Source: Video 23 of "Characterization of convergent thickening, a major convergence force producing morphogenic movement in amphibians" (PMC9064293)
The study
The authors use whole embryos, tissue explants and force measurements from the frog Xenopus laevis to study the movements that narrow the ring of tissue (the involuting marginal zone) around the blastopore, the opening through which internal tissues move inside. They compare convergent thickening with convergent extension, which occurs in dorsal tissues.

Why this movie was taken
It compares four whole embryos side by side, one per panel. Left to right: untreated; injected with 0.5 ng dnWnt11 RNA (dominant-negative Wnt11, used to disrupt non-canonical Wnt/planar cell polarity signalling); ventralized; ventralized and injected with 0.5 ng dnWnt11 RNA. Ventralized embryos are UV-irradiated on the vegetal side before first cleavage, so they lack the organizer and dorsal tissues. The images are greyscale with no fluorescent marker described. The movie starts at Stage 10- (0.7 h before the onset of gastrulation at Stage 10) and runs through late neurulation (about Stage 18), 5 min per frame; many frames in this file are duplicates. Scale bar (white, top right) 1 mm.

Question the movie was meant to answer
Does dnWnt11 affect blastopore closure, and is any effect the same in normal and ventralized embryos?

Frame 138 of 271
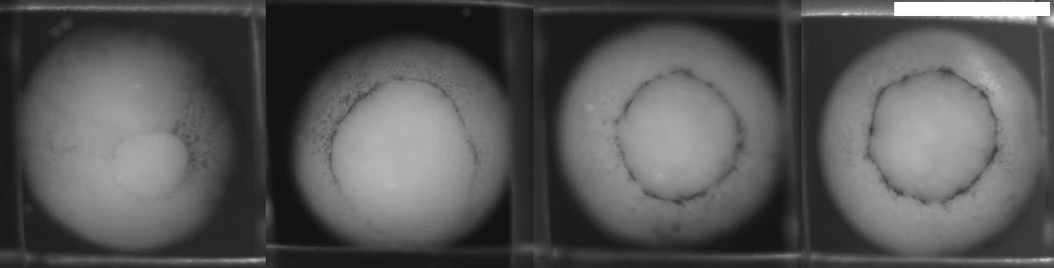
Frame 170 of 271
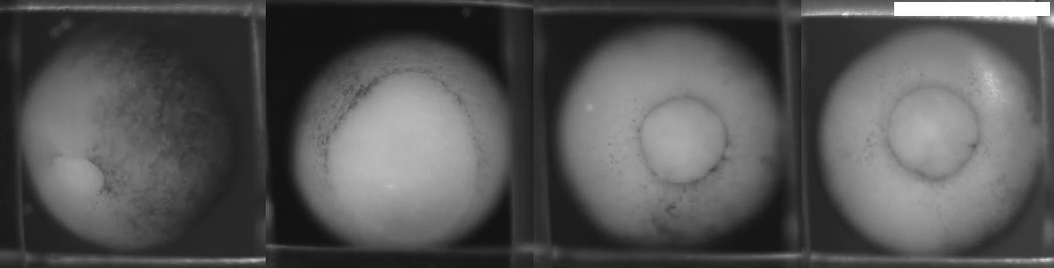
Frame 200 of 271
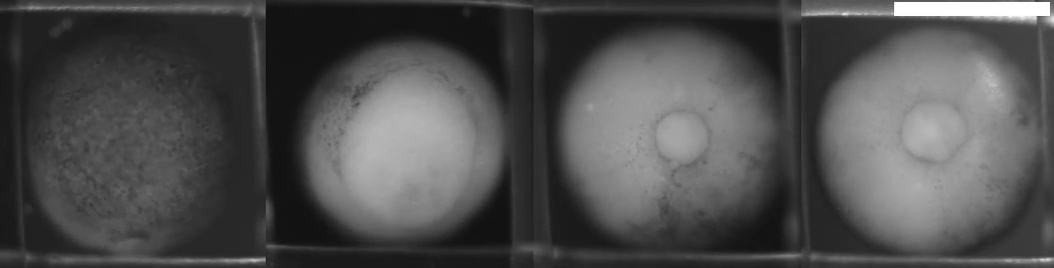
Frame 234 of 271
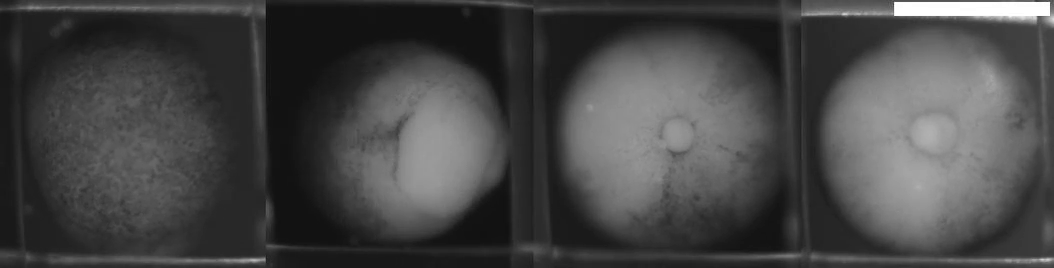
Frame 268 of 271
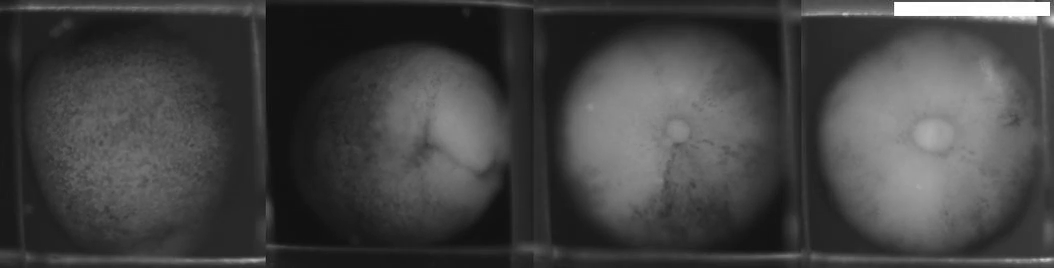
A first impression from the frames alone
Blastopore stalls, slips back slightly, then starts to constrict again hours later. Seen: the exposed yolk stops narrowing by about frame 138. The flanks and ventral rim move slightly outward by about frame 170, and the margin then tightens from about frame 200 while much yolk is still exposed. Both ventralized embryos close steadily through the same period. Known: dorsal convergent extension depends on planar cell polarity signalling, while convergent thickening is thought to need it less. Inference: the ring may generate force throughout but be balanced, and briefly overcome, by dorsal tissue that cannot converge and extend. The late constriction may then come from rising force in the ring or from yielding of the resisting tissue. A plain weakening of the ring would predict slow closure, not a reversal.

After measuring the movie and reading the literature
Stalled frog blastopore widens again before tightening
In the one filmed frog embryo with blocked Wnt11 signalling, the ring of tissue closing over the yolk stops, widens again for about two hours and probably tightens later, whereas embryos lacking dorsal tissue keep closing.

Two limits come first. Only one dnWnt11 embryo was filmed at full time resolution, and the paper's average of four such embryos is flat between G+5.25 and G+8 h, not rising. The cause cannot be tested from these movies.

The frog blastopore normally narrows until the yolk is covered. In the embryo given dnWnt11 but left with its dorsal tissue, the rim encloses least area near frame 110 (G+3.8 h). By frame 174 (G+6.5 h) its width has grown about 7%. In the same movie 0 of 2 ventralized embryos do this.

The first reader's emphasis on the rim opposite the first lip is wrong. That rim stops last, at about G+5 h, and hardly retreats. The dorsal side turns round at about G+2.5-3.1 h and the flanks mostly in between.

Tilt contributes. The dorsal edge leaves view after about frame 142, and a fit to the whole rim suggests tilt rising to about 16 degrees. A fit to the visible ventral and flank arc instead opens from about 39.5 to 45 degrees with little tilt. Yolk marks show no common shift in frames 90-124, then spread apart in 124-172, though several were poorly tracked. Flattening is too small.

In Video 22 the 1 myosin IIB morphant with dorsal tissue also narrows, stalls and widens, and the 1 ventralized morphant closes. So widening occurs in 2 of 2 such filmed embryos, one per treatment. The morphant does not re-tighten, and its dorsal side could not be identified, so it tests neither the order nor the late step. Stills of a second dnWnt11 embryo are suggestive but unmeasured.

The late tightening is weak evidence. The embryo swings round at frames 206-238, which narrows the view. Afterwards the yolk's vertical extent still falls from 117 to 85 px.

The paper reports the stall and explains it: dorsal cells leave convergent thickening for convergent extension and, unable to perform it, supply neither force. My inference is that the dorsal ring goes slack and the yolk's load stretches it. Against this, disrupting the pathway also lowered ventral explant force by 41%, not significantly, so a generally weak ring is possible. Nothing separates slack from resisting dorsal tissue. A related yield-then-resume cycle is known in explants, in the opposite sector (PMC5896886).

What remains new is small: re-widening, its order in one embryo, and possible late tightening. Two-angle films of many embryos, with the dorsal sector removed at the stall, would settle it.

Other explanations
1. Rigid tilt: needs coherent yolk shift; not found in frames 90-124, and width across the tilt axis grows, but the whole-rim fit does show rising tilt. About 15% as sole cause; partial contribution likely.
2. Flattening: embryo area +3-4% against rim width +7% linear. About 5%.
3. Ring weakened everywhere: ventralized + dnWnt11 still closes, slightly late, but the 41% ventral force drop leaves this open. About 15%. A weak ring loaded by yolk could also widen, so reversal alone does not refute it, contrary to the first reader.
4. First reader's resisting dorsal tissue: dorsal-first order favours slackening, but nothing here separates them; a variant of the best explanation.
5. Failed vegetal rotation, mesoderm migration, epiboly or toxicity: not tested. About 10%.
6. Late tightening as foreshortening: likely the main part in frames 206-238, less so in 240-268.

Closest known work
Nearest, opened: PMC9064293 (source). Same embryo and treatment, same stall, same proposed cause. Left as new: the re-widening itself, its dorsal-to-ventral order (1 embryo) and possible late tightening (1 embryo).
PMC5896886 (passages opened): normal marginal-zone explants show force rise, plateau from about G+7.5 h and a second rise from about G+10.5 h; plateau attributed to yielding ventrolateral tissue. Similar yield-then-resume idea, but explants, and the opposite sector yields.
Not opened, cited by the source: Ewald et al. 2004 (dorsal Xdd1 delays closure more than ventral); Skoglund et al. 2008 and Rolo 2007 (MHC IIB knockdown blocks closure; ventralization rescues). PMC12715262 (Sox8; abstract opening only): closure defects, no reversal mentioned there. Searches gave no abstract describing reopening under such a block; older papers may.

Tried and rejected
Tilt and flattening as full explanations, with the whole-rim fit remaining as contrary evidence. Intensity threshold for late yolk area included bright ectoderm. Polar traces at frames 200-220 followed the outer edge. Dorsal-first order in the morphant: not testable. First morphant script failed, rerun. Ventralized traces after about frame 206 hit pigment or the radius limit and are unused.

